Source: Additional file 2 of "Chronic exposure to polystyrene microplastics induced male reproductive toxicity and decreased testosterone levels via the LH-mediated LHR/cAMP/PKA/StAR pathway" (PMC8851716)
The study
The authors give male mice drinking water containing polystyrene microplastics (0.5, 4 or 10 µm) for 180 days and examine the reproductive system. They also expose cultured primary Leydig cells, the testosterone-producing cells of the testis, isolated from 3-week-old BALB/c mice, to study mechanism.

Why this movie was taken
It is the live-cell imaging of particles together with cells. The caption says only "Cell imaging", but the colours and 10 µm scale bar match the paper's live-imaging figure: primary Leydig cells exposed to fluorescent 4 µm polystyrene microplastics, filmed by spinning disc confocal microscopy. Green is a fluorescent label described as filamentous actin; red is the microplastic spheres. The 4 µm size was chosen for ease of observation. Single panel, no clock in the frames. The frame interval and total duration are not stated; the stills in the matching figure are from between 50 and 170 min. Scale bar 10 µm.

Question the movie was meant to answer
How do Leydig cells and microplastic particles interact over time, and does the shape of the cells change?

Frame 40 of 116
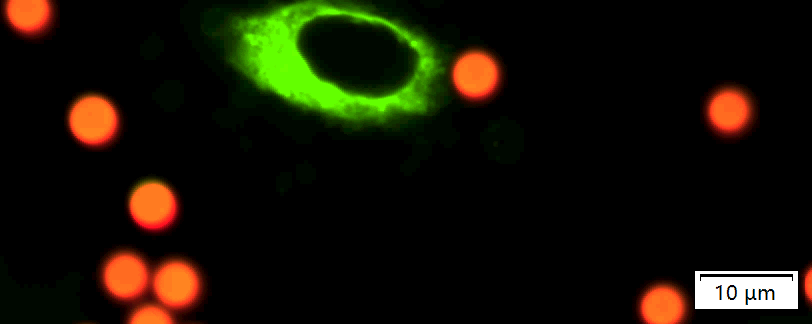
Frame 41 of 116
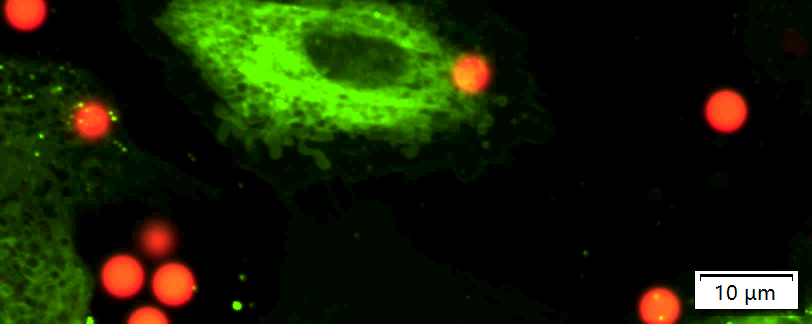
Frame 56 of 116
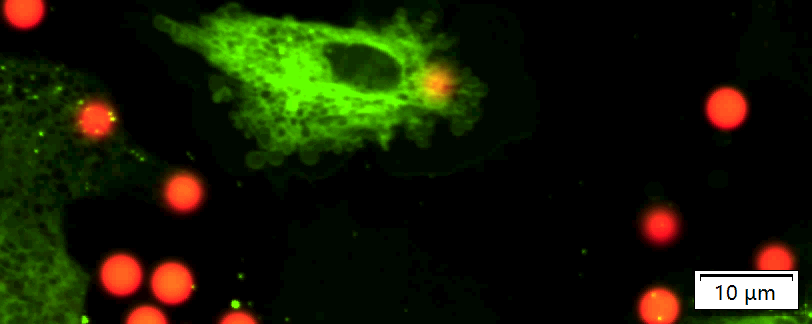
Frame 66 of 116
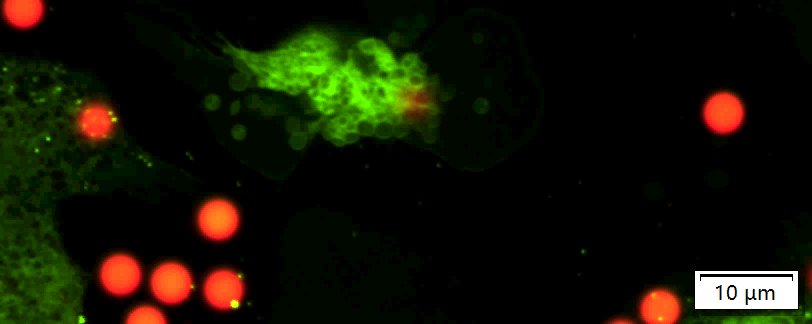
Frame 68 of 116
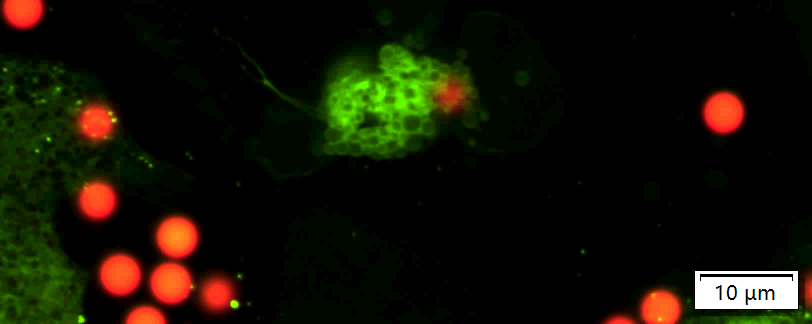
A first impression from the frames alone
Round dark vacuoles become prominent before retraction and may grow into the final honeycomb. Seen: early cytoplasmic gaps are small and irregular. By about 30-43 rounder dark holes are distinct in the lower cytoplasm, before the clear retraction from about 46. They spread and look larger through 60, and the rounded body at 68 is packed with bright-bordered compartments. Established: ER or other organelle dilation can precede some non-apoptotic deaths, and Leydig cells have abundant smooth ER and lipid droplets. Inference: vacuolation may start the process rather than follow rounding. The focal plane also differs between early and later frames, so part of the change may be optical.

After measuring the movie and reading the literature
Dark holes do not grow before cell collapse
In the one testis cell seen to collapse, the small dark holes were already there at the start and showed no measurable growth before it pulled in; what changed instead was that rounded, swollen membrane bulbs sprouted at the edge of its inner membranes while its thin outer skirt was already shrinking.

One brightly stained Leydig cell is touched by a 4 um sphere, pulls in and ends as a ball of bubbles. The first reader proposed that round dark vacuoles become prominent before retraction and may grow into the final honeycomb. Identity and cause cannot be tested here: there is no organelle marker, no sphere-free movie, and only one collapsing cell.

The holes and honeycomb are real, but I found no sustained growth of the holes before retraction. The focal plane wanders early, so I compared frames with the same nucleus-to-cytoplasm brightness. Density, diameter, depth and number of large holes match between early frames and frames 29-45; the same detector registers the later honeycomb. Two of two usable tracked holes keep their size, about 0.9 and 0.7 um. Against this, large holes rise briefly at 26-34, hole area is higher at 53-58 once the cell is shrinking, and planted holes are only partly recovered. A modest or late enlargement is therefore possible. The simplest reading is that the holes are organelles the stain does not enter.

What visibly changes is the rim of the stained network. From about frame 34 grey-filled bulbs and thick tubules bud from it inside a fainter cell outline. In matched frames its roughness goes from 0.24 to 0.39 um. I first took this to precede retraction, because stained area stays near 400 um2 until frame 49. That area includes the bulbs. The bright core shrinks throughout, and the faint skirt draws in from 14.0 to 11.9 um over the same frames. Bulbs and retraction begin together, and either could lead. Bulbs line the rim at 63-66 and similar bodies form the lower edge of the ball at 67-68; I infer, without tracking, that they supply part of the honeycomb.

The caption calls the green label filamentous actin, yet Fig. 5A is labelled 'Dio', a membrane dye. Stained internal membrane, perhaps ER, is the natural reading; mitochondria and surface blebs remain open. The paper says the cell curled up after uptake and shows the bulbs without comment. A neighbour carrying a sphere throughout does not collapse, and a few bulbs pre-date contact, so light damage is a serious rival to the sphere.

ER dilation in dying cells is well described, as is rapid ER fragmentation. This is one unmarked example of a known kind. A useful test would be ER-lumen and lipid-droplet markers at low light, with and without spheres.

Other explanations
1) Reader's view, dark vacuoles growing into the honeycomb. For: hole area up at 53-58, the enlarging hole near the sphere at 58-63, the transient rise at 26-34; the ball interior does contain dark-centred compartments. Against: no sustained change in matched frames, tracked holes steady. As a start of the process about 10%; as a late contribution to the honeycomb about 35%.
2) Optical change only. For the dark holes: fits well, the matched comparison removes the difference, about 60% contribution. For the bulbs: 5%, they change between consecutive matched frames 36-47.
3) Bulbs are plasma-membrane blebs. For: round, at an edge, the skirt is shrinking, large faint blebs or skirts by 56-70. Against: at 34-58 the faint cell outline lies outside them and some are branched tubules. About 20%.
4) Swollen mitochondria: lipophilic dyes can mark them (established knowledge). About 15%.
5) Bulbs are a result of retraction (membrane slack) rather than an early step. For: skirt and core shrink at the same time. About 45%.
6) Trigger is light or dye, not the sphere. For: the brightly stained cell dies, the dim neighbour with a sphere survives, a few bulbs pre-date contact. No control. About 45%.

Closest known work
Nearest: PMC6385239 (opened), gambogic acid: ER and mitochondria dilate into ring-shaped vacuoles that fill the cell before death, shown with markers and time-lapse. Same: swollen membrane compartments filling a dying cell. Differs: drug, cancer cells, hours. PMC7862314 (opened), sorafenib: ER-dilation vacuoles and non-apoptotic death in stellate cells, ER dye and electron microscopy. PMC2668765 (opened): glutamate or ionomycin turns neuronal ER into vesicles within minutes, before overt damage and reversibly; here the order is not resolved. PMC9844005 (opened): primary mouse skin cells take up spheres up to 6 um with only minor acute toxicity. PMC11359750 (opened): 5 um polystyrene and TM3 Leydig cells, mitochondrial oxidative stress and apoptosis; the passages returned did not describe vacuolation. PMC11853634 (listing only, a check, not opened): light-induced mitochondrial shape change. Left as new: only the setting, one live Leydig cell with microplastic spheres; no paper found showing it in the searches made, which cover open papers only.

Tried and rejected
My earlier claim that bulbs precede retraction by 8-10 frames: withdrawn, because the constant area included the bulbs, and the core and the faint skirt were already shrinking. Hole counting without focus matching: planes mixed. Ring template: failed its positive control on the obvious honeycomb, not used. Bright-blob count of bulbs: does not rise with the bulbs (about 41 at 10-17, 28-32 at 26-51) and always returns the smallest size; it goes against a simple increase in bulb number but marks skirt texture too, so roughness and rim area are used. Planted-hole tests in checks stopped with errors; a check completed. Hole 2 tracking jumped. Outline roughness of the left neighbour is unstable (0.23-0.65 um, focus dependent) and is not a usable control; it shows no step at 41-47 (0.27-0.29). The radius at level 95 is non-monotonic (6.8 at 44-47, 8.2 at 48-51) and not relied on.

